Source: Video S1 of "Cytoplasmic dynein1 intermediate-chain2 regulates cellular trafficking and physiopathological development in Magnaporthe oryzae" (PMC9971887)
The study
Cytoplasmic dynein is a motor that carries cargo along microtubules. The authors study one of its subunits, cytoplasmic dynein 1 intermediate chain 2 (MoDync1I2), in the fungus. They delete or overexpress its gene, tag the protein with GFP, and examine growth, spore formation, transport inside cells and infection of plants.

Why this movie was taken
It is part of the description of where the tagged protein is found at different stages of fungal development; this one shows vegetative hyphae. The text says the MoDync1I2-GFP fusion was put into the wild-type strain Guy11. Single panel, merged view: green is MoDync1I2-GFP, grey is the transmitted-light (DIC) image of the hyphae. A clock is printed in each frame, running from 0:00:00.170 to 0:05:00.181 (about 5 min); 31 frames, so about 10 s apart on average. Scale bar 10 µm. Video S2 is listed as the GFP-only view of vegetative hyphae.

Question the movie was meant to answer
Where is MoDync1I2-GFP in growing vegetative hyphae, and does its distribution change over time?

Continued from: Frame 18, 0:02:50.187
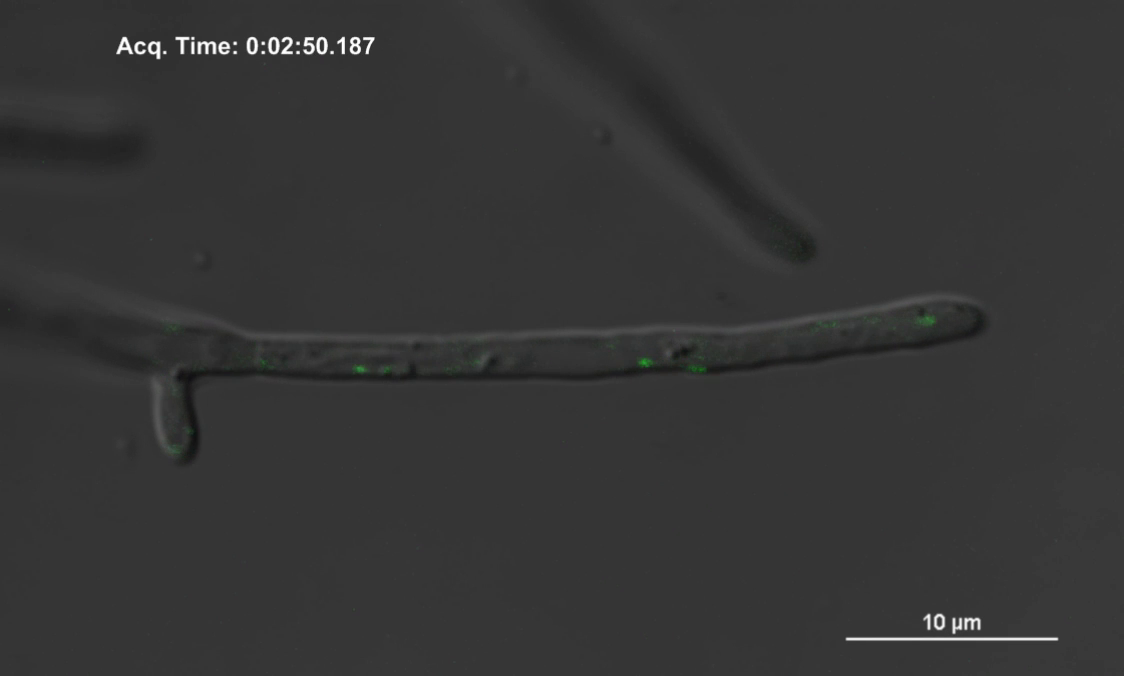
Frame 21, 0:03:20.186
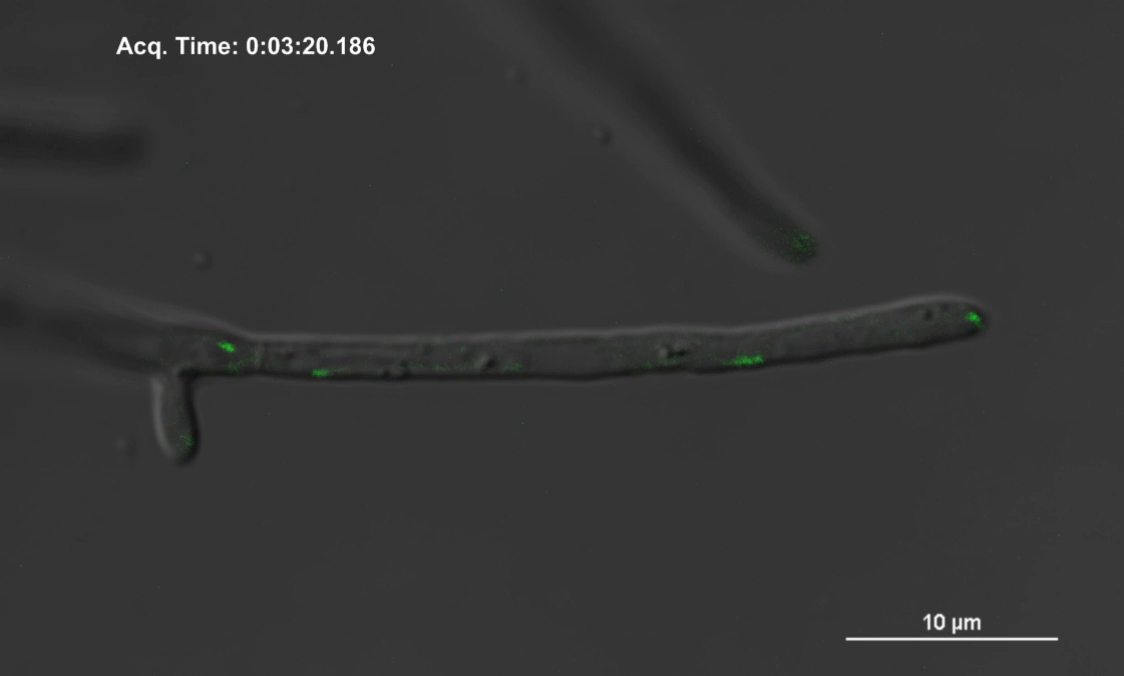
MoDync1I2-GFP refills the main apex again, and this delivery can be followed as it slows. The patch about 3 µm back probably advances 1.5 µm in the first ten seconds, brightens, then gains only about 0.6 µm and settles against the apical wall. A microtubule plus end stalling at the tip would explain this, with dynein held there. A side-wall patch in mid-hypha follows tipward by about 2.4 µm overall, briefly breaking up before forming a streak.

At the base, MoDync1I2 converges on the septum-like line from both sides: the rearward patch continues but slows, while a patch in the parent hypha brightens and moves toward the line. It runs along the side opposite the branch, so it is probably not the faint spot I thought might resupply the branch, which stays nearly empty. From the stretch where the rearward run began, a faint spot meanwhile creeps the other way, tipward by about 0.7–0.9 µm per step at first and then more slowly. Opposite flows diverging within the apical compartment fit microtubules growing outward from its middle, perhaps from nuclei; alternatively, dynein in the rearward patch could be walking toward minus ends at the septum.

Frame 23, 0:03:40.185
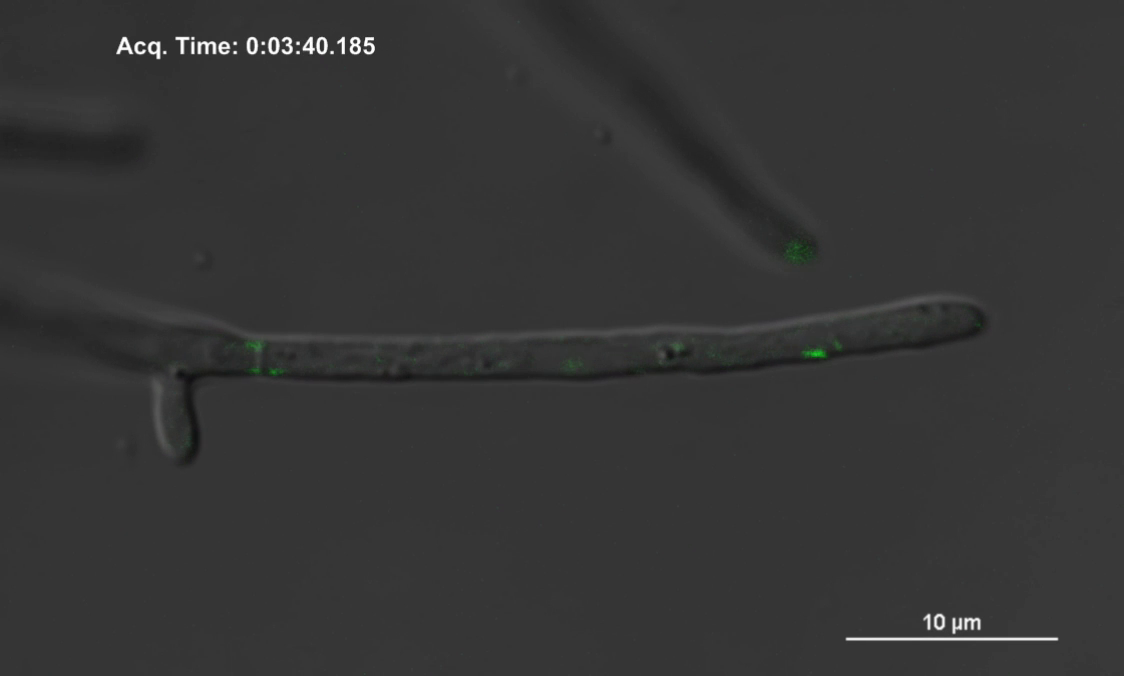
MoDync1I2-GFP nearly completes its convergence on the septum-like line. The rearward patch moves about 1 µm in each ten-second step along the side wall and stops about 0.8 µm short, while the parent-hypha patch barely moves at first and then advances just over 1 µm onto the line. Signal ends concentrated at the two edges of the line, where it meets the side walls; the edge nearest the rearward patch already held a weaker spot. This could be two sets of microtubule plus ends growing toward a septum; dynein walking to septal minus ends remains possible, though the pace is slow.

The main apex empties in the first ten seconds, after a stay of about ten to twenty seconds against the wall, much like its earlier ones. A diffuse patch then lies about 3 µm behind the tip, as if dynein had left with cargo or on a shrinking microtubule, but it too fades within ten seconds.

The side-wall patch keeps advancing, about 1.9 and then 1.3 µm, probably as the next delivery. It closes on a faint spot ahead that stays put, so the two are not carried together.

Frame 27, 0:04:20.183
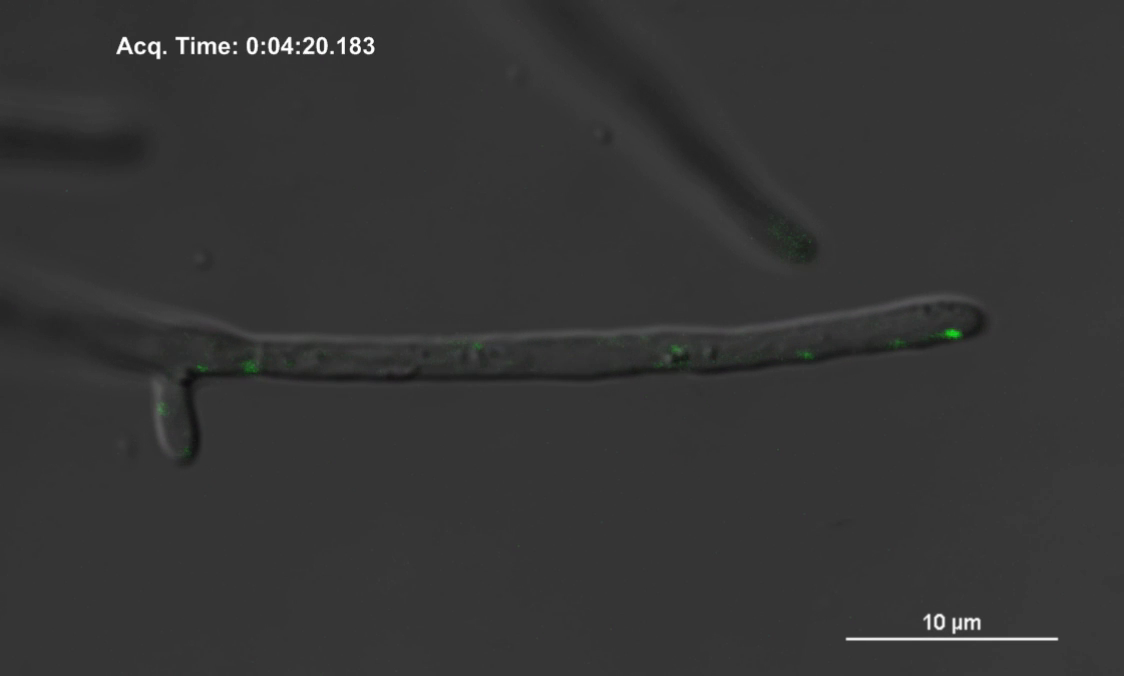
MoDync1I2-GFP sends its next delivery toward the main apex, and this is the clearest run so far. The bright side-wall patch covers about 6.5 µm in 40 s: roughly 1 µm in the first ten seconds, then 2.4 and 2.0, then 1.2 as it comes within about 1.5 µm of the tip. In the first step it reaches the stationary faint spot, which is not left behind, so it may have taken up that dynein. The patch stays compact with a faint tail, as expected if dynein rides a plus end that grows, then slows near the apex; slow kinesin-driven transport remains possible. Weaker spots behind it may be followers.

At the septum-like line, the patch that stopped just short is gone within ten seconds while both edges stay bright, so it probably joined them. Dynein remains there throughout, shifting between both edges and one. Its residence is therefore longer than my "transient" reading implied, perhaps through repeated arrivals and departures. At the end, spots appear near the side branch's base and inside the branch, but their origin cannot be traced.

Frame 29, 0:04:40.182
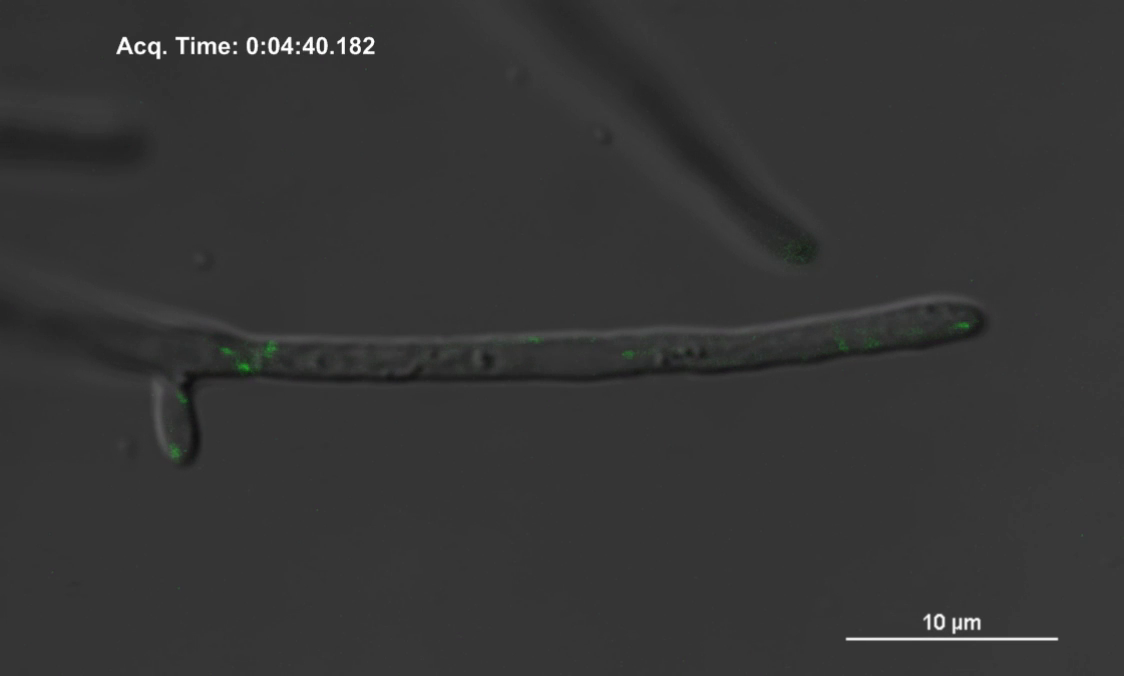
MoDync1I2-GFP completes its clearest delivery: the bright patch advances another 1.2 µm and presses against the main apex, then within ten seconds dims and sits about 0.7 µm back. This repeated fill-and-empty pattern fits dynein arriving on a plus end, then departing with cargo or on a shrinking microtubule. Two followers first move up along the same side by about 1.3 and 2.2 µm, but then blur into diffuse patches 5–7 µm behind the tip, so the next delivery is less certain.

The side branch is probably resupplied through its base, as I suspected earlier. A spot partway along appears to move about 2 µm to near the tip, while another, perhaps from the parent hypha, enters behind it.

In mid-hypha, a patch moves rearward from beside the granules at about 1 µm per ten seconds. Dynein at the septum-like line first concentrates at one edge, then scatters into spots on both sides, again suggesting turnover rather than fixed anchorage.

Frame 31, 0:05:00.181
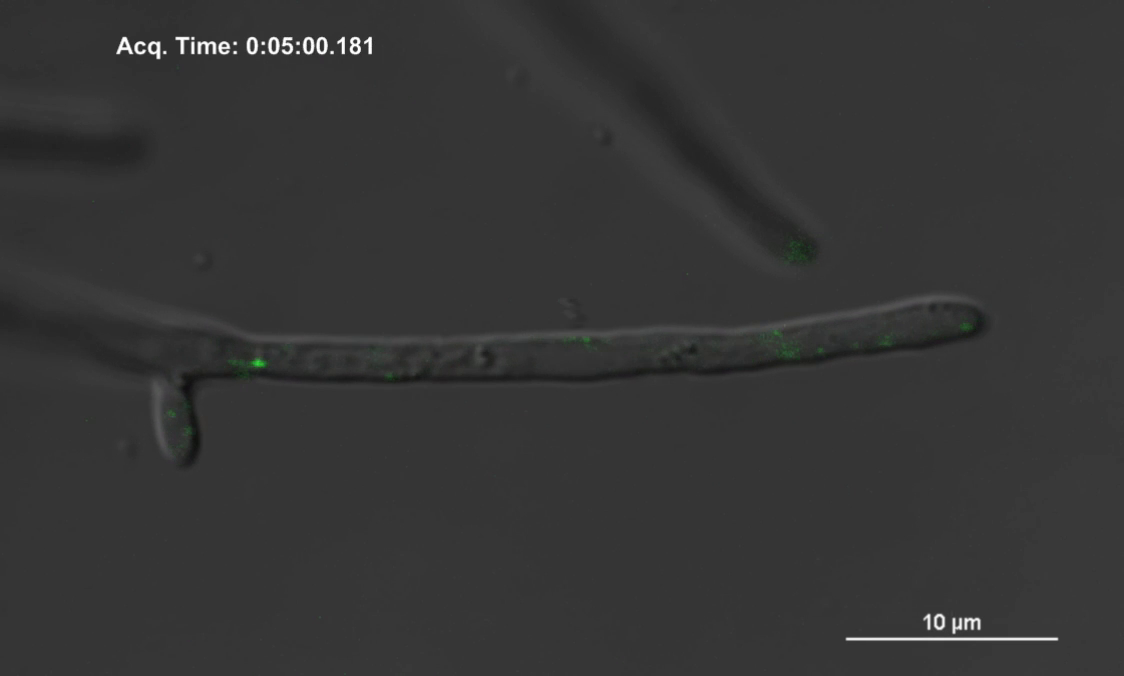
MoDync1I2-GFP keeps exchanging at the hyphal ends and the septum-like line. At the main apex, the patch I took to be leaving first returns about 0.5 µm to the wall and only then fades back, so the earlier retreat was not a departure; a plus end that shrinks briefly and regrows could do this. The followers sharpen and advance about 0.8 µm, then stall and weaken, so no replacement arrives by the end.

The side branch loses its tip patch and ends with scattered specks, so its resupply is not retained. The mid-hypha rearward run also fails to continue.

At the septum-like line, scattered dynein gathers into one bright spot with a tail toward the parent hypha, while a spot on the apical side moves about 0.9 µm tipward and fades.

Over five minutes, then, dynein visits the main apex in pulses of tens of seconds, but at the septum-like line, after earlier brief visits, it has stayed for the last eighty seconds while changing shape. None of the in-focus tips has measurably lengthened, so this exchange does not need elongation. Plus-end delivery explains it best, although *M. oryzae* microtubules have been reported to grow about twice as fast (0.44 µm/s, PMC10932144); labelled microtubules and faster imaging are needed to separate it from slow cargo transport.

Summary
Cytoplasmic dynein carries cargo toward microtubule minus ends, but it must first reach sites where cargo is loaded. In this hypha, MoDync1I2-GFP forms discrete, mobile patches. One bright patch runs tipward for nearly 12 µm and probably refills the apex at 1:10; others run rearward toward the septum-like line. Apical refills occur near 0:40, 1:10, 1:50, 3:10 and 4:30, each lasting roughly ten to thirty seconds. The clearest delivery covers about 8 µm from 3:40, slowing as it nears the tip. The side branch empties and refills on a largely independent schedule, probably through its base. MoDync1I2 converges on the septum-like line from both sides twice, near 0:50 and 3:40; the first gathering disperses, the second stays to the end. Total signal falls by 2:10 and then largely recovers, so bleaching does not explain the changes, and nearly stationary granules argue against bulk flow. Riding growing microtubule plus ends is the best explanation, but neither microtubules nor cargo are labelled, and identities across ten-second gaps are inferred.

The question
MoDync1I2-GFP occupies patches at hyphal tips, along the sides and at the septum-like line, and its distribution changes within ten seconds. The frames at 0:00 and 0:40 show an occupied apex with different patches behind it; 1:30 shows apical signal with little at the line; 3:40 shows an almost empty apex with bright septal edges; 5:00 shows a weak apex and a bright septal spot. The movie answers location and change clearly for this hypha, although dynein outside the focal plane is missed. It does not show a growing hypha: the main tip and the branch do not measurably lengthen, whereas wild-type hyphae elsewhere grew about 0.8 µm/min (PMC7098657). It does not establish the mechanism.

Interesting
1. MoDync1I2 repeatedly gathers at the septum-like line, approaching from both sides. The septum may capture plus ends, or anchor minus ends: in *Aspergillus*, minus ends lie at septa and nuclei, and overactivated dynein relocates from plus ends to septa (PMC9802684). The recurrence is fairly certain; the cause is not. Test: image MoDync1I2 with tubulin, EB1 and a septal marker.

2. Tipward patches often move at ~0.1–0.2 µm/s and slow near the apex, suggesting plus-end comets that stall there. Confidence is moderate, because microtubules in *M. oryzae* hyphae reportedly grow at about 0.44 µm/s (PMC10932144). Test: image EB1 together with MoDync1I2 at one-second intervals or faster, then compare low-dose benomyl with kinesin-1 deletion, since kinesin-1 helps dynein reach plus ends in filamentous fungi (PMC9802684).

3. Dynein cycles at the main apex without measurable extension, so cycling may not require elongation. The neighbouring tip, also not visibly extending, keeps hazy signal in every frame, but it varies about sixfold, so it may cycle too. The lack of extension is clear; the comparison is weak because the neighbour is out of focus. Test: take z-stacks of many tips, relating elongation to dynein residence time.

